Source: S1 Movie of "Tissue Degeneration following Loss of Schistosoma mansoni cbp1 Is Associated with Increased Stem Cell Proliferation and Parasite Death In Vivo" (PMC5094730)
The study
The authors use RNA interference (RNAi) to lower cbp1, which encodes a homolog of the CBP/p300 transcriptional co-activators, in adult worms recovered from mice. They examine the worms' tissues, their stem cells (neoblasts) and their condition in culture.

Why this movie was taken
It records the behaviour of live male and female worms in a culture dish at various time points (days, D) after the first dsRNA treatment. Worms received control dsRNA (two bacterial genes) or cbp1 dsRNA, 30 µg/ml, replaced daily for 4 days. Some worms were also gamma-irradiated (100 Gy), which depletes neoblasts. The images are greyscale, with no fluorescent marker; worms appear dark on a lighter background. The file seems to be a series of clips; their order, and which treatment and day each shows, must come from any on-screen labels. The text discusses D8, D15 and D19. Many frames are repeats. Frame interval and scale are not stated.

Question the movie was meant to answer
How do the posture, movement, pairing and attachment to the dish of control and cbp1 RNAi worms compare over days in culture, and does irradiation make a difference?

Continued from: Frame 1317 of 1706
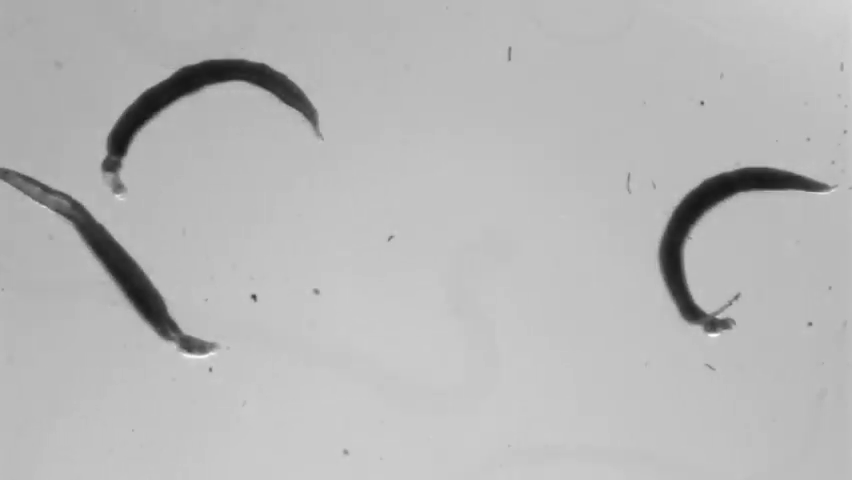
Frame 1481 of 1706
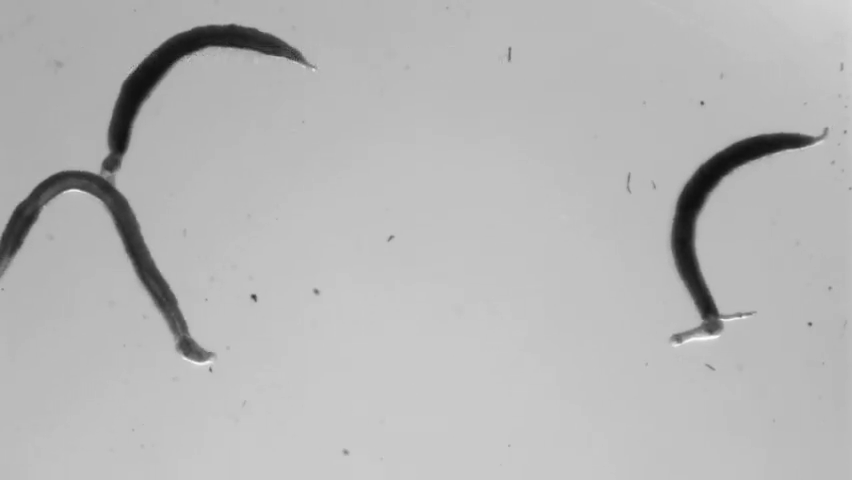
Control worms irradiated with 100 Gy still have working muscle and apparently firm grip at D15, so neoblast loss alone, which these frames cannot confirm, does not reproduce the poor grip of the cbp1(RNAi) worms. The right-hand male extends his tucked forebody, sweeps it steadily through a wide arc to the opposite side, then holds it there, while his junction barely shifts, again fitting ventral-sucker anchorage. The thin process at that junction persists and tilts outward, consistent with a paired female, though no canal is resolved.

The lower-left worm arches from nearly straight into a tall bend behind a front end that hardly moves. Dark and pale stretches shift along its trunk, and the front trunk ends paler. Its body-wall muscle is probably pushing pigmented blood-meal residue through the blind gut, although twisting could contribute. The upper male slowly lifts his tail from a steady front; the arch reaching his forebody may be simple overlap.

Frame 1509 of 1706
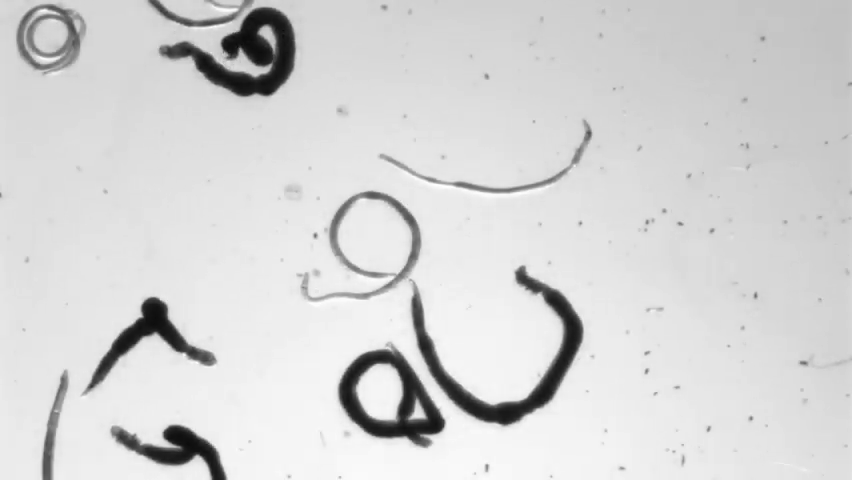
The irradiated control male keeps probing as his D15 clip fades: his forebody swings from pointing sideways to pointing down while his junction and trunk barely move. This again fits ventral-sucker anchorage, and adds to the case that 100 Gy has not disabled his muscle or grip.

The incoming worms have no readable label yet. Most hold nearly fixed postures over this short interval, but one male lying in a wide arc swings his ragged front end inward by nearly a body width, junction included, so his muscle works and his front is not firmly held. The sexes lie apart: one slender worm, probably a female, is wound into a spiral, another is looped, and others are curved or nearly straight, all outside robust males. One male is coiled, one looped and one sharply kinked, and the wide-arc male shows local swellings. Such shapes suggest uneven muscle tone and resemble the cbp1(RNAi) D8 and D15 worms. Irradiated cbp1(RNAi) worms are therefore a plausible guess, but the treatment is not yet known.

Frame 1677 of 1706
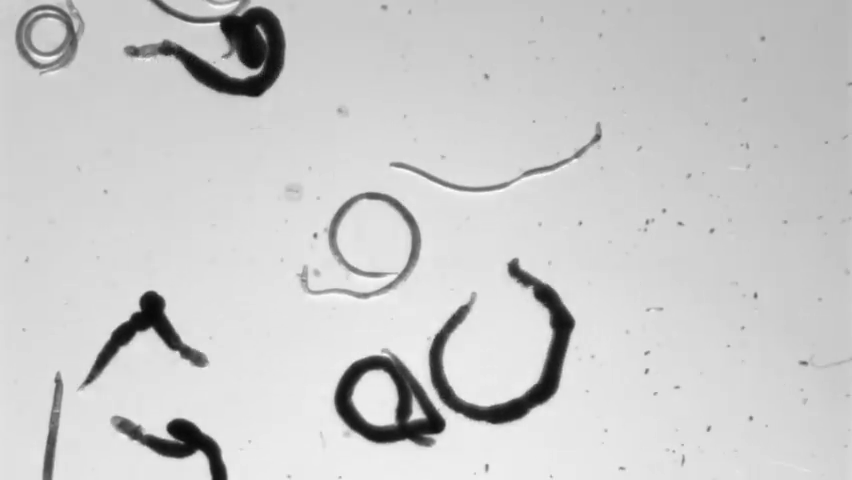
The label confirms my guess: these worms are cbp1(RNAi) D15, irradiated. They still contract strongly, but the sexes are separated and at least one male grips poorly, as in the non-irradiated cbp1(RNAi) worms. The wide-arc male first kinks his tail sharply inward, then gradually opens his trunk into a shallow arc with several local swellings, and finally closes it into an almost complete ring. Longitudinal muscle probably shortens on alternating sides, with uneven tone producing the swellings. His front junction sways out and back by nearly two body widths, unlike the steady junction of the irradiated control, so firm sucker anchorage is unlikely.

Grip is not equally poor in all. The kinked male and the folded male at the lower edge move their fronts by only about half a body width, the second while he twists his trunk into a tight loop. The upper male's front shifts by about one before he extends his pale forebody late. The coiled male stays knotted. One female ripples her body, but the spiral and looped females hardly change.

Irradiation thus neither visibly rescues the cbp1(RNAi) worms nor causes this state in controls. In other work 100 Gy depleted neoblasts and tegument progenitors within a week but spared other differentiated cells [PMC5927768]. If it did so here, cbp1 is probably needed in differentiated tissues such as muscle, nerves or tegument; which one is not shown.

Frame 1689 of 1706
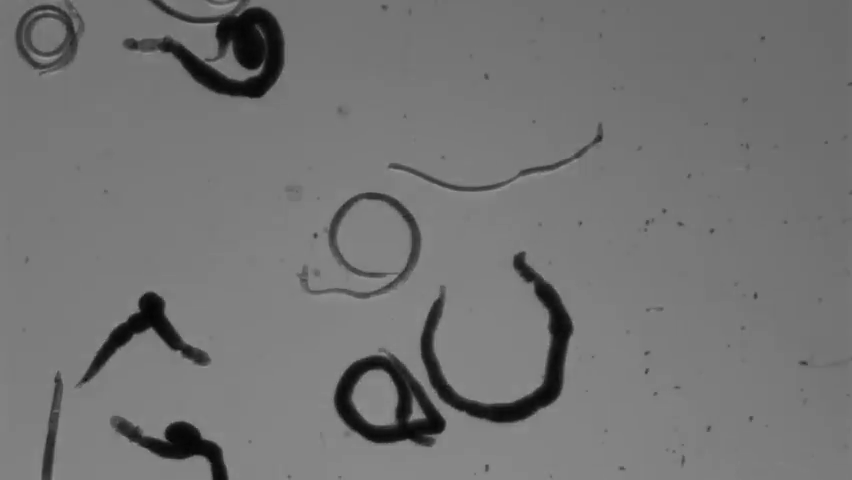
Irradiated cbp1(RNAi) worms at D15 still contract reversibly as their clip fades, so their muscle keeps working to the end. The wide-arc male reopens his nearly closed ring: his tapered tail swings steadily outward, away from his front end, and the bend behind it loosens. Longitudinal muscle along the inside of the curve is probably relaxing while the opposite side shortens. His front junction barely shifts and his ragged forebody moves only slightly. This brief steadiness does not show grip, because a bend confined to the tail may not pull on the front, but it does make his weak anchorage intermittent evidence rather than a constant state.

The upper male also uncurls a thin tip from beside his coil, probably his tail. The knotted male and the spiral and looped females hold still, which could be sustained tone or rest. The sexes remain apart, so pairing does not recover in view, and irradiation still shows no visible rescue.

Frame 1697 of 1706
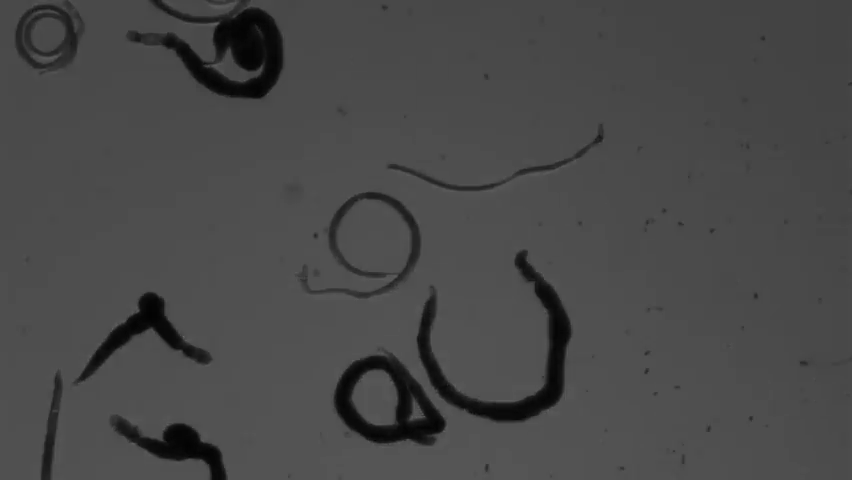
The irradiated cbp1(RNAi) worms at D15 are still contracting as the movie darkens, so their muscle is not exhausted, but nothing new suggests recovered grip or pairing. The wide-arc male keeps opening his ring: his tapered tail drifts a little farther outward while the front half of his body barely moves. Longitudinal muscle along the inner side is probably still relaxing. With so little pull reaching the front end, this again does not test his suckers.

The upper male raises his pale forebody slightly, and the sharply kinked male stretches his tail tip a little, both small local movements. The knotted male and the coiled females hold still, and the sexes stay apart.

Across the clips, irradiated controls kept steady anchorage, while several but not all cbp1(RNAi) males from D8 on had fronts that slid or swayed, with or without irradiation. That favours a need for cbp1 beyond neoblasts, although few worms were shown, and the movie reveals neither neoblast numbers nor the failing tissue.

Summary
Adult schistosomes bend and stretch with body-wall muscle pulling against a sucker grip. Males normally hold a slender female in a ventral canal. Control worms at D2 (to about frame 293) swung their tails and probed with their forebodies while the junction near the presumed ventral sucker stayed within about a quarter of a body width. At D19 (frames 377-481) two of three did the same and the third slipped once, by about a body width. Thin processes suggested that females were still held.

cbp1(RNAi) worms at D2 (frame 681) still moved and seemed as well anchored as controls. By D8 (857) the sexes lay apart, two females were coiled, and one male's junction was dragged back about a body width when his forebody shortened. At D15 (1065-1093) three males' fronts slid or swayed by one to more than two body widths and another stayed knotted. At D19 (1121-1317) a male's whole front end swung about three body widths, three times at nearly even intervals.

Irradiated controls at D15 (1481-1509) stayed anchored and probing, one apparently paired. Irradiated cbp1(RNAi) worms at D15 (1677-1697) were unpaired, with knotted or kinked males and spiral females; one male's front swayed nearly two body widths, but others stayed steadier. Muscle contracted in every group, so paralysis is not the main change.

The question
The movie answers partly. Controls kept smooth curves, forebody probing, apparent grip and probably some pairing to D19 (frames 293, 377-481). cbp1(RNAi) worms looked near normal at D2 (681), then were separated with loosening grip from D8 (857), with clearer grip loss and abnormal postures at D15 and D19 (1065, 1121-1317). Irradiation alone did not reproduce this (1481), nor did it visibly prevent it (1677). In other work 100 Gy depleted neoblasts but spared most differentiated cells [PMC5927768]; if it did so here, cbp1 is probably needed outside neoblasts.

The limits are few worms, changing groups of animals, no D8 control, grip inferred from body movement, and no view of separation happening. Grip loss also differed between males (1677), was not always tested by movement (1689), and one control slipped once (between 377 and 469).

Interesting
1. Some cbp1(RNAi) males formed knots, kinks and local swellings while their ends still moved (1065, 1677). This could mean uneven muscle tone, from faulty nerve control or local tissue damage. The shapes are clear, the cause a guess. In other work, inhibiting protein kinase C caused coiling, unpairing and ventral-sucker detachment together [PMC4055629], so one signalling fault could link all three. Test: phalloidin and neuronal staining, and contraction responses to serotonin or praziquantel.

2. Unpaired cbp1(RNAi) females often held spirals (857, 1697) and hardly moved. This could be sustained contraction, or simply how females rest without a male. I am moderately sure of the posture and unsure of its cause. Test: film unpaired control females at matched days, and offer cbp1(RNAi) females healthy males.

3. Small, similar ovals, possibly eggs, were abundant at D2 and D8 (293, 681, 857) but sparse in every D15 and D19 clip, control or cbp1(RNAi), irradiated or not (377, 1065, 1317). Time in culture, or removal with medium changes, therefore explains them better than irradiation. Confidence is low, because debris and magnification also differ. Test: count and identify eggs daily, and stain ovaries and vitellaria.

